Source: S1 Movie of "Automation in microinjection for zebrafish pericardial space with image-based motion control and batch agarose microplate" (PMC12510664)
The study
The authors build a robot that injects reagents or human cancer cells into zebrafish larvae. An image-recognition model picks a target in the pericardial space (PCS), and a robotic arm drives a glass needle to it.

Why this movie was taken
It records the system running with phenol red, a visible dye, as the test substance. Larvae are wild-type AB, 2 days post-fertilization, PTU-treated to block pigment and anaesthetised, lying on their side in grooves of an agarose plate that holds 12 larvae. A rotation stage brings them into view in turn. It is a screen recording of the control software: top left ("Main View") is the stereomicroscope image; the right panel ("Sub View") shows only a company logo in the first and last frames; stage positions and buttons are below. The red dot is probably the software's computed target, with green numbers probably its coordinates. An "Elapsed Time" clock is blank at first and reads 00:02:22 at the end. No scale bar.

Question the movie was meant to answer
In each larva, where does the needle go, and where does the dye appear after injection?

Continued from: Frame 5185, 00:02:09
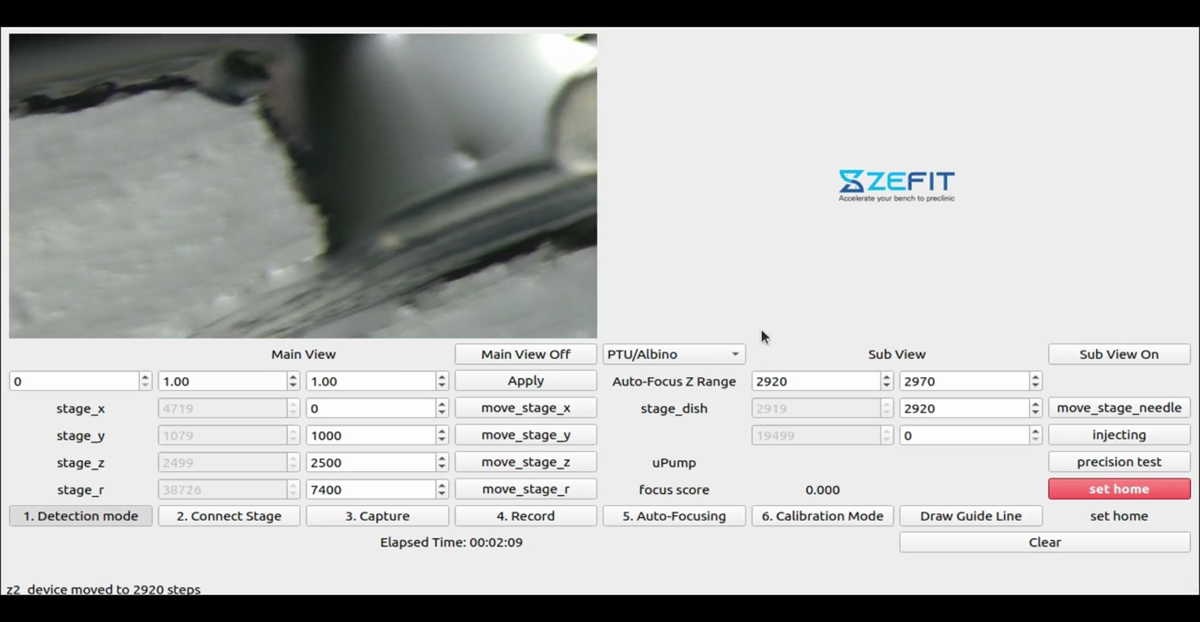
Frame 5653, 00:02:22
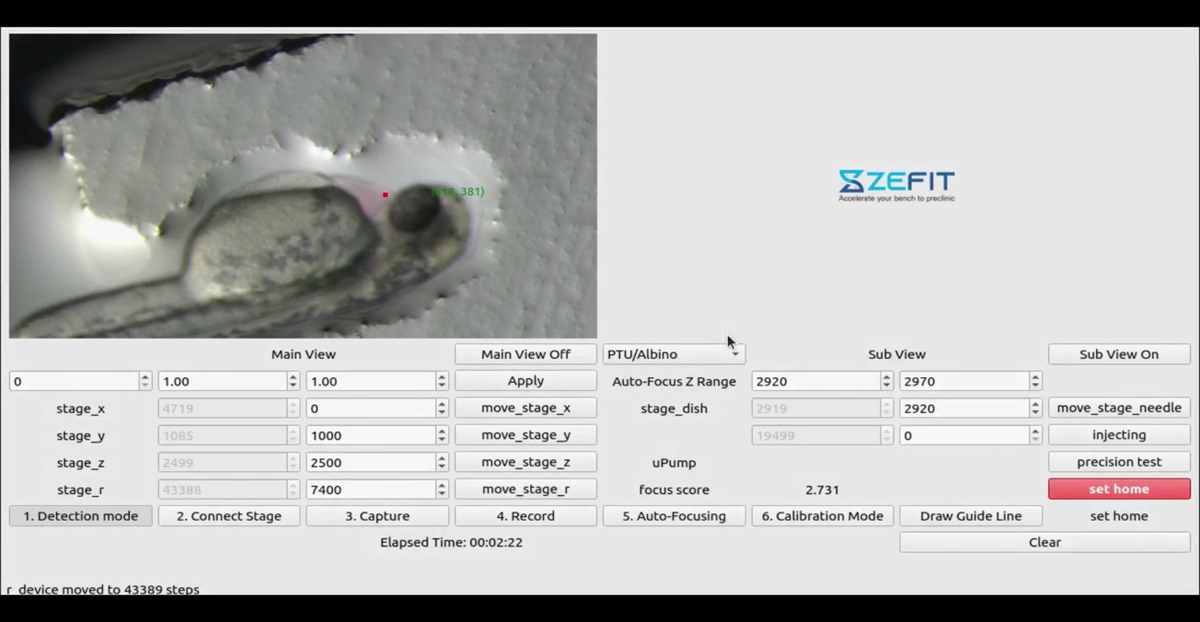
The twelfth and last larva takes phenol red into its pericardial space. Its wedge is clear at 2:13 and still untinted at 2:16, when the needle pushes the eye into an oval; dye appears at 2:17 and the needle is out by 2:19. The eye stays slightly oval, so recoil is incomplete here.

The larva arriving at 2:22 already carries dye. The stage has advanced 36,000 steps, twelve 3,000-step positions, and its pigment pattern and agarose edge match the first larva, injected about 2 min 15 s earlier. Its wedge is still tinted, with no yolk deposit or cloud outside, so the cavity lining has held much of the dye.

The dye has also changed state: orange just after injection, it is now pink. Compared with the same larva undyed and at the same focus, it absorbs far less blue light but nearly as much green, while the yolk and agarose hardly change. Phenol red does this as its fluid becomes more alkaline [PMC12650545], so the injected solution has probably come to the pH of the surrounding body fluid; no pH value can be read without calibration.

The rear of the pocket over the yolk remains untinted. Heartbeat and diffusion should have mixed one open cavity by now, so a separate or nearly closed-off space is favoured. Later survival is not shown.

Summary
At 2 days, a zebrafish larva's heart lies in a fluid-filled pericardial cavity between yolk and head, lined by thin epithelium. Before injection the wedge there and a thin layer over the ventral yolk flicker while yolk and eye stay still, probably the beating heart and moving blood. The needle, parked over the first larva, moves clear without dragging tissue and ejects a test cloud into the medium, which spreads and fades over about 12 s. Then all twelve larvae are injected in view. In each the wedge is clear with the needle in position, the head yields, dye appears, and the needle leaves; dye onsets fall at 0:06, 0:18, 0:29, 0:41, 0:54, 1:06, 1:18, 1:29, 1:41, 1:53, 2:05 and 2:17. Dye follows needle placement, so it comes from expelled fluid rather than puncture. Heads mostly recoil, without visible escape movement. At 2:22 the first larva returns after twelve 3,000-step positions. Its wedge is still tinted about 2 min 15 s after injection, but the dye has turned from orange to pink, its more alkaline form.

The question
In all twelve larvae the needle crosses the dorsal rear head in projection and delivers dye to the ventral wedge between yolk and eye, where the pericardial space is expected. None shows a yolk deposit or a cloud like the test ejection. The dye's rear edge repeatedly lies at an oblique fold along the yolk's front. The movie answers the question well for where dye appears, with persistence shown in one larva. The hidden tip, depth and unresolved heart chambers prevent proof that dye lies inside the pericardium, and small leaks or dilution into blood could be missed. Sampling was too sparse to give a heart rate, and stage motion hides whether beating changes after injection.

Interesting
1. Phenol red reports more than position. In the first larva its absorption of blue relative to green fell by half or more in 2 min 15 s, and most other larvae shifted partly within seconds, while the test cloud kept its hue as it thinned. The injected solution was probably more acidic than the cavity fluid and equilibrated with it; phenol red changes between about pH 6.8 and 8.2 [PMC12650545]. Confidence: high for the colour shift, moderate for pH as cause. Test: inject buffered phenol red of known pH and calibrate with a ratiometric pH dye.

2. The clear pocket over the yolk stays largely untinted, at 2:22 as well. It is probably the perivitelline space, an avascular layer between periderm and yolk syncytial layer [PMC13055049]; the flickering layer beneath may be blood on the yolk surface. In the study's trypan blue movie the first larva also keeps a clear pocket after more than 2 min, and one larva takes dye into the pocket first, then the wedge, so the pocket can be filled and some passage, or a second release by the needle, is possible. Confidence: moderate to high for a partition, moderate for identity. Test: co-inject large and small fluorescent dextrans in larvae with labelled vessels.

3. Dark, branched cells remain on the yolk and the eye stays dark. PTU is usually started between about 12 and 24 hours, and a lower dose at about 24 hours leaves considerable melanin [PMC3384602]; late or weak treatment is therefore likely. Confidence: high for residual melanin, low for cause. Test: vary PTU start and dose, and measure melanin.

4. The head rolls under the needle, and the projected route passes near the probable ear. Recoil suggests soft, elastic tissue, but injury could go unseen. Confidence: high for deformation, low for injury. Test: image the needle track in three dimensions, stain dying cells, and compare heartbeat, balance and survival with uninjected siblings.

